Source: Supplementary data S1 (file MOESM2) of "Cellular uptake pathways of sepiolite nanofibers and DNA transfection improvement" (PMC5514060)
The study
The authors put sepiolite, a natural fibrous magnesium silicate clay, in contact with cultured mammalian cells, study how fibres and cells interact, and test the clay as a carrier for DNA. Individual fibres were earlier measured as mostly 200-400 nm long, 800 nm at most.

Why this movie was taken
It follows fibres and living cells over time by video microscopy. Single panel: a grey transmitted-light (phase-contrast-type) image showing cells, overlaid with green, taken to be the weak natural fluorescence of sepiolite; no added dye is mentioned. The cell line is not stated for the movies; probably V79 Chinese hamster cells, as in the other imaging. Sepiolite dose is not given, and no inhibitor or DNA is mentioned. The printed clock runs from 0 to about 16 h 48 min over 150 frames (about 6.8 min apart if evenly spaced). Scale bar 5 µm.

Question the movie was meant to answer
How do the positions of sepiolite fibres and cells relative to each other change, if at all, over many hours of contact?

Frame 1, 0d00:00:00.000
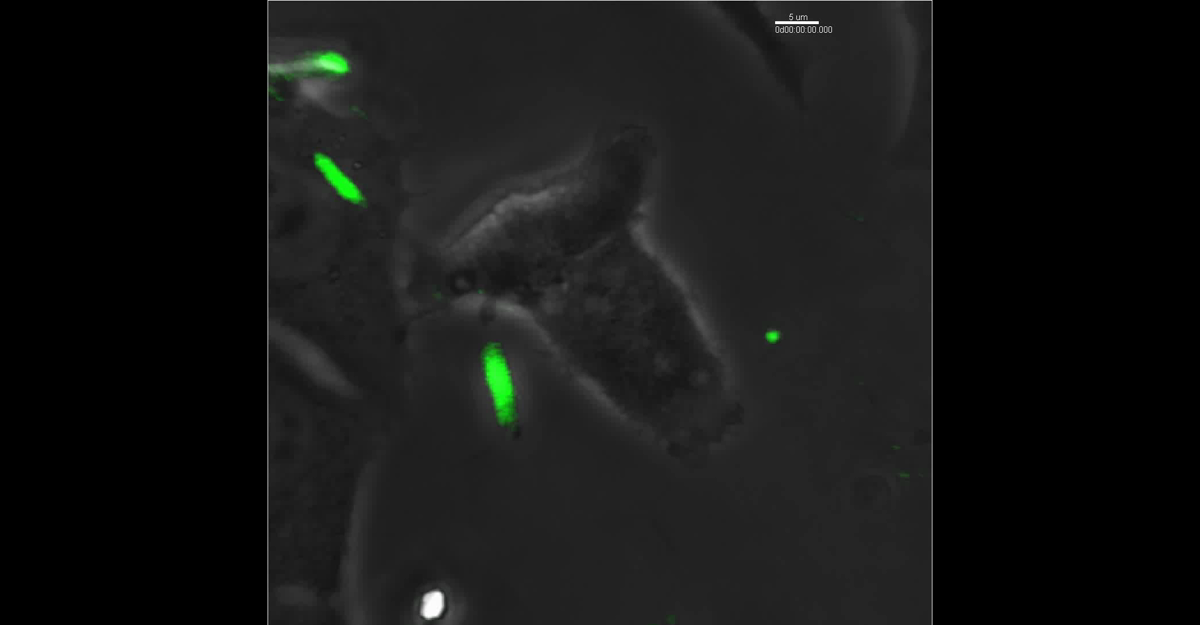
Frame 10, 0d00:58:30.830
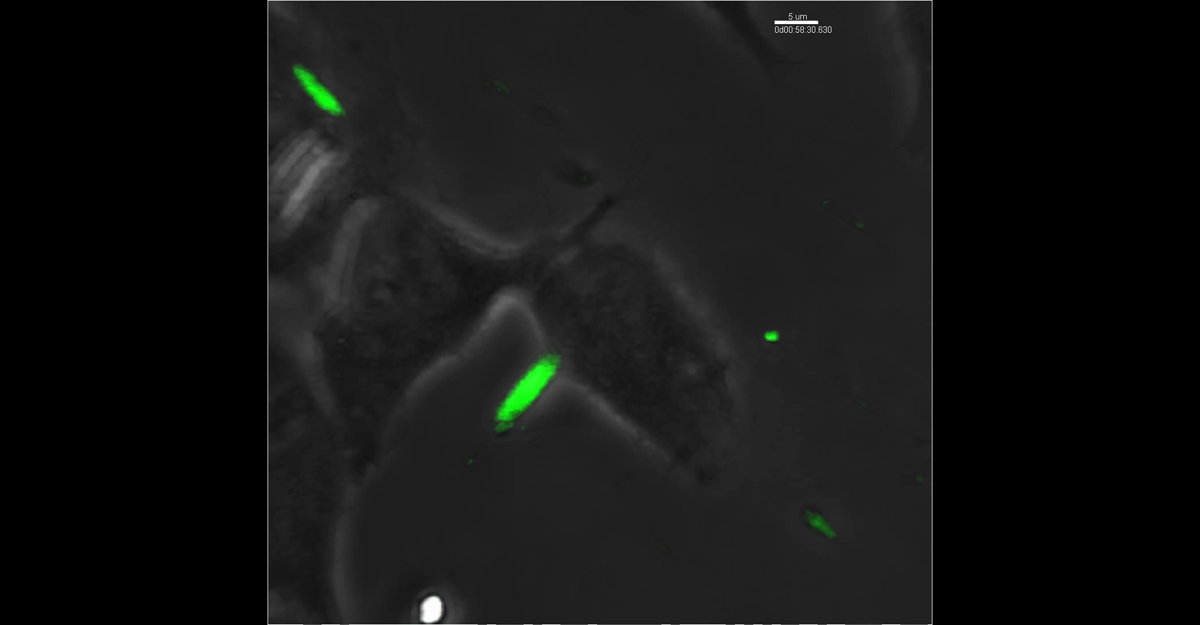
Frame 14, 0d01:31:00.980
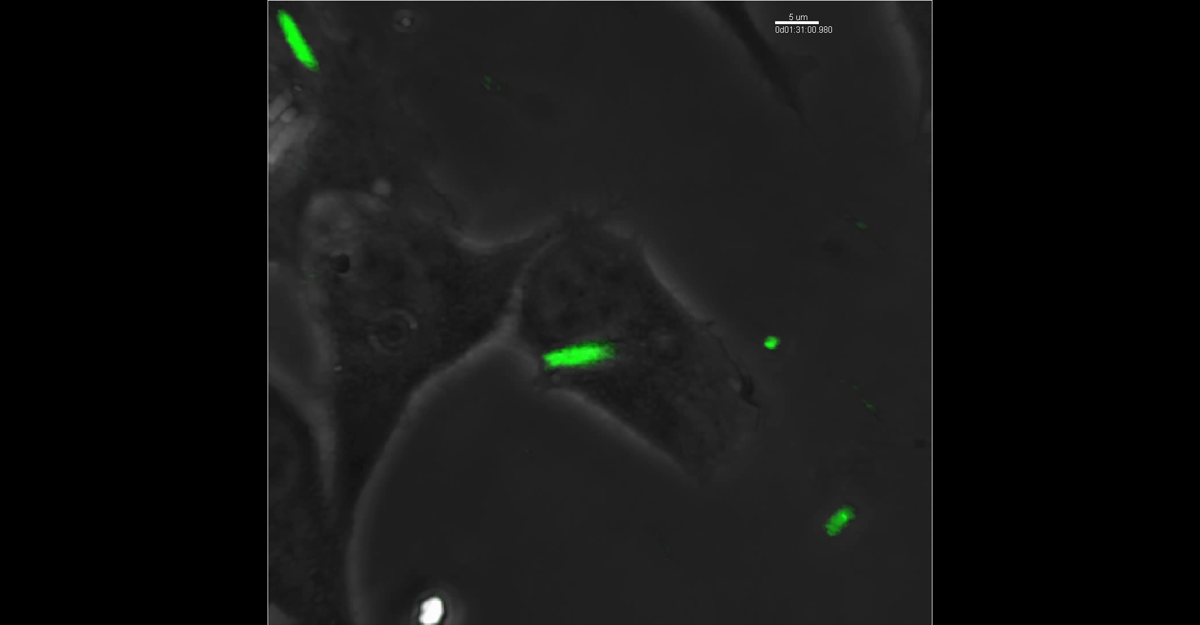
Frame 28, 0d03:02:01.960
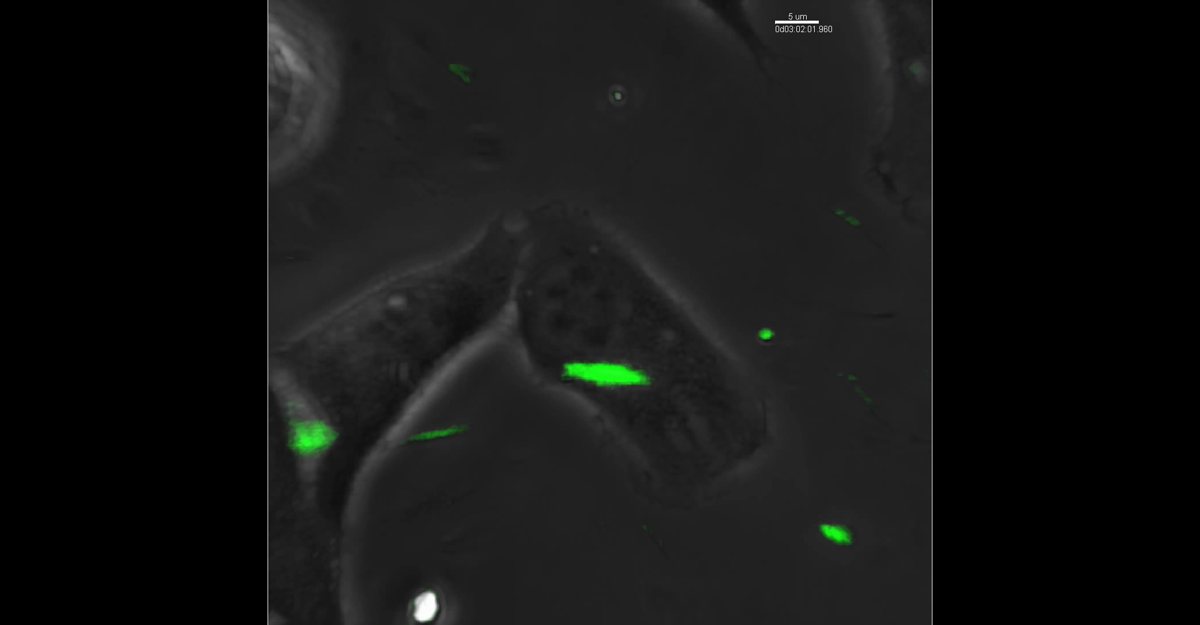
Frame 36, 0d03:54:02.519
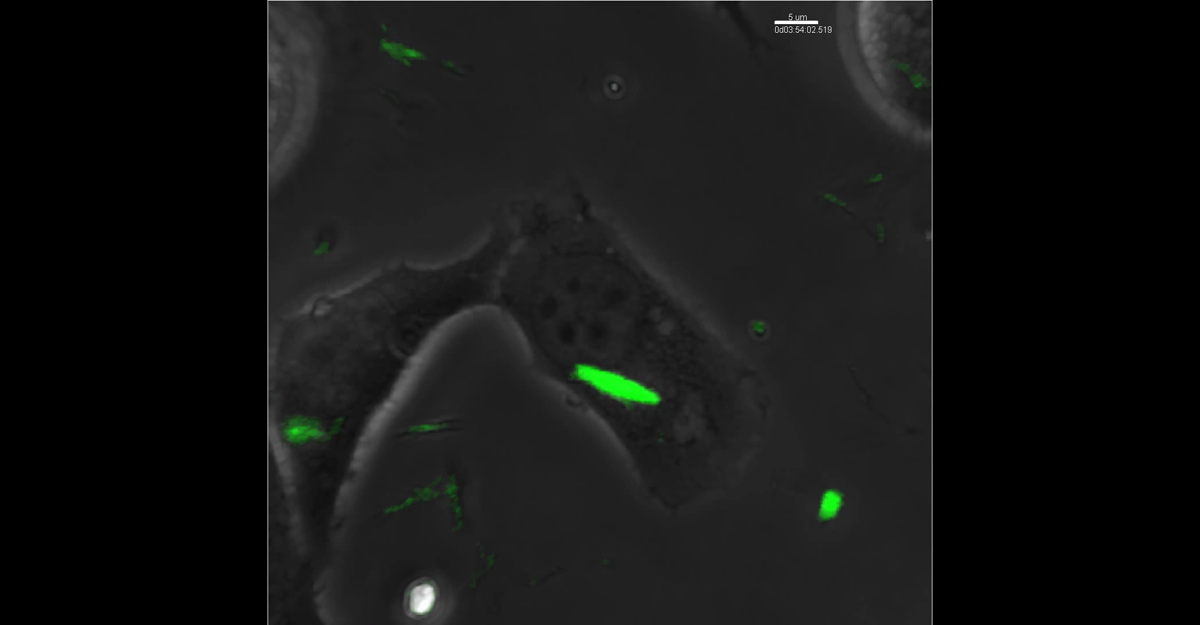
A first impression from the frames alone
A non-professional phagocyte takes hold of a roughly 10 µm clay bundle by one tip and draws it lengthwise over itself within tens of minutes. Frames: the bundle lies outside the margin at frame 9, touches it with one end at frame 10, and lies almost wholly within the cell outline at frame 13. Fixed particles stay put. It then stays within the outline to frame 150. The background concerns fibres up to 800 nm, so directed handling of an object many times longer is not explained by it. Established: integrin or membrane adhesion coupled to retrograde actin flow can carry surface particles inward. Inference: the tip contact acts as a clutch and the bundle is pulled end-on. It could equally be overrun from above and lie under the cell. This is one event.

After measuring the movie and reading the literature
Hamster cell pulls in a ten-micrometre clay bundle
In one filmed event, a clay-fibre bundle about 9-10 µm long swings to point one end at a cell, probably a hamster cell, and within about 20 minutes slides lengthwise across the cell edge while fixed objects nearby stay still.

What cannot be tested comes first: there is no z-stack, membrane or actin label, or inhibitor with these movies, so the motor, the 'tip clutch' and whether the bundle ends over, inside or under the cell remain open.

The event itself is real. For 45 minutes a clay bundle 9-10 µm long rests in the notch beside a cell, moving 1.2 µm net. Between frames 8 and 10 its near tip reaches the margin and its axis turns from 92 to 50 degrees. Between frames 10 and 12 it slides almost purely along its own axis, 3.2 then 3.0 µm by centroid; its capped far end covers 8.6 µm in 13 minutes. It then lies inside the cell outline. The background shifts by 3 pixels or less and the cell body by under 1 µm, so stage drift and a cell gliding over a resting bundle do not explain it.

Inward passage repeats. I noted six captures: one here, three in MOESM5, one in MOESM3 and one weaker case in MOESM4. I tracked four, and all four moved in the lab frame, about 9 to 18 µm. They were chosen because they were taken in, so this is not a capture rate. The end-first swing and lengthwise slide is clear in one of the six.

Several results cut against the neat story. The swing starts about the far end, before visible contact, and then turns about the middle, so flow or jostling may have begun it. The bundle slips 1.65 µm back at frames 16-17. On crossing it loses over half its green signal while two neighbours stay steady, which on a confocal suggests a lift onto the cell's back; but only two of the four tracked bodies dim, one brightens, and phase detail stays fairly sharp. The speed is about a quarter of that of surface beads on fibroblasts.

The best explanation is adhesion at the margin followed by active inward transport, plausibly actin-driven and leading to engulfment. Alignment needs no special handling: a rod pulled by one end will trail along the pull (inference).

The authors report uptake in these movies, probably this one as 'Internalization A', and favour macropinocytosis with pseudopods. Size, swing and slide were not found in the parts read. The nearest paper I opened films macrophages pulling in asbestos fibres; nanowire uptake in epithelial and hamster cells is also known, and tip-first entry with rotation is a published idea. What is left is one measured example at a non-professional cell, of modest interest.

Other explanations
(1) Cell slides over a stationary bundle: for - overlap alone would look the same in stills; against - the bundle moves about 9 µm in the lab frame while the margin gains about 2 µm by eye. About 3%.
(2) Same inward motion but ventral, with the bundle dragged under the cell: for - no z-stack, green recovers, sharp phase detail; against - dimming with neighbours unchanged, weak because only 2 of 4 tracked bodies dim. About 25% for final position; it does not change the fact of transport.
(3) Fluid flow or drift of a loose bundle: for - loose pieces come and go, and the swing begins before visible contact and about the far end, so flow or jostling could start it; against - neighbours stay, the slide is along the axis into the cell and the bundle is kept to frame 150. About 10% for the slide, about 40% for part of the swing.
(4) Stage drift, focus drift or splice: excluded for the motion (background 3 px or less, steady controls); the skipped 13-14 interval is after the key slide.
(5) Needle-like piercing, as the paper suggests for single fibres: the bundle is about 2.6 µm wide; no evidence. About 3%.

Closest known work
Nearest opened: PMC6549298 (passages): live imaging of asbestos with RAW macrophages; says macrophages contact particles by filopodia, pull them to the body and internalise them, and shows ends of long fibres being taken in. Same: live capture and pulling of fibres, some >10 µm. Differs: professional phagocytes, asbestos. What is left as new: one tracked swing and lengthwise slide of a clay bundle at a non-professional cell.
PMC5333412 (passages): silicon nanowires entering CHO-type hamster cells by membrane wrapping; cites Shi 2011, 'cell entry of one-dimensional nanomaterials occurs by tip recognition and rotation' (original not opened). Same: non-professional hamster cell and rods. Differs: nanowires; no such capture track in the passages searched.
PMC6588221 (passages): 5 µm nanowires in A549 epithelial cells; uptake needs dynamin and actin polymerisation. Differs: counts, no capture kinematics found.
PMC5299216 (passages): beads on fibroblast lamellipodia carried rearward by actin polymerisation, 46 nm/s. Same: the proposed motor. Differs: 1 µm coated beads placed by laser trap.
PMC5514060: source, opened.
PMC2518865 (search abstract only): virus particles in directed movement along actin-rich protrusions.

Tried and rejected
Stage drift or splice as the cause (background shift 3 px or less, continuous clock over frames 5-13). Global focus or laser change as the cause of dimming (neighbours steady over frames 9-20). Overrun of a still bundle (lab-frame motion). My first reading of the dimming as a sign of lifting onto the cell's back was weakened: only 2 of 4 tracked bodies dim, one brightens on crossing. My first reading of a hinge at the contact was dropped: the far end is the pivot at frames 8-9 and the middle at 9-10. Thresholded tip positions at frames 12-17 are unreliable because the near end is dim; the capped far end was used. A MOESM5 control track has an 8.2 µm jump (probable swap of neighbouring fragments) and a main-movie body near (837,525) wobbles up to 3.5 µm a step; neither is used as a stillness control. Some adjacent MOESM3 frames look identical (11/12, 14/15, 16/17), so its timing is not used. End-first entry as a rule: the large MOESM5 aggregate enters obliquely and others are too round or poorly resolved to score.

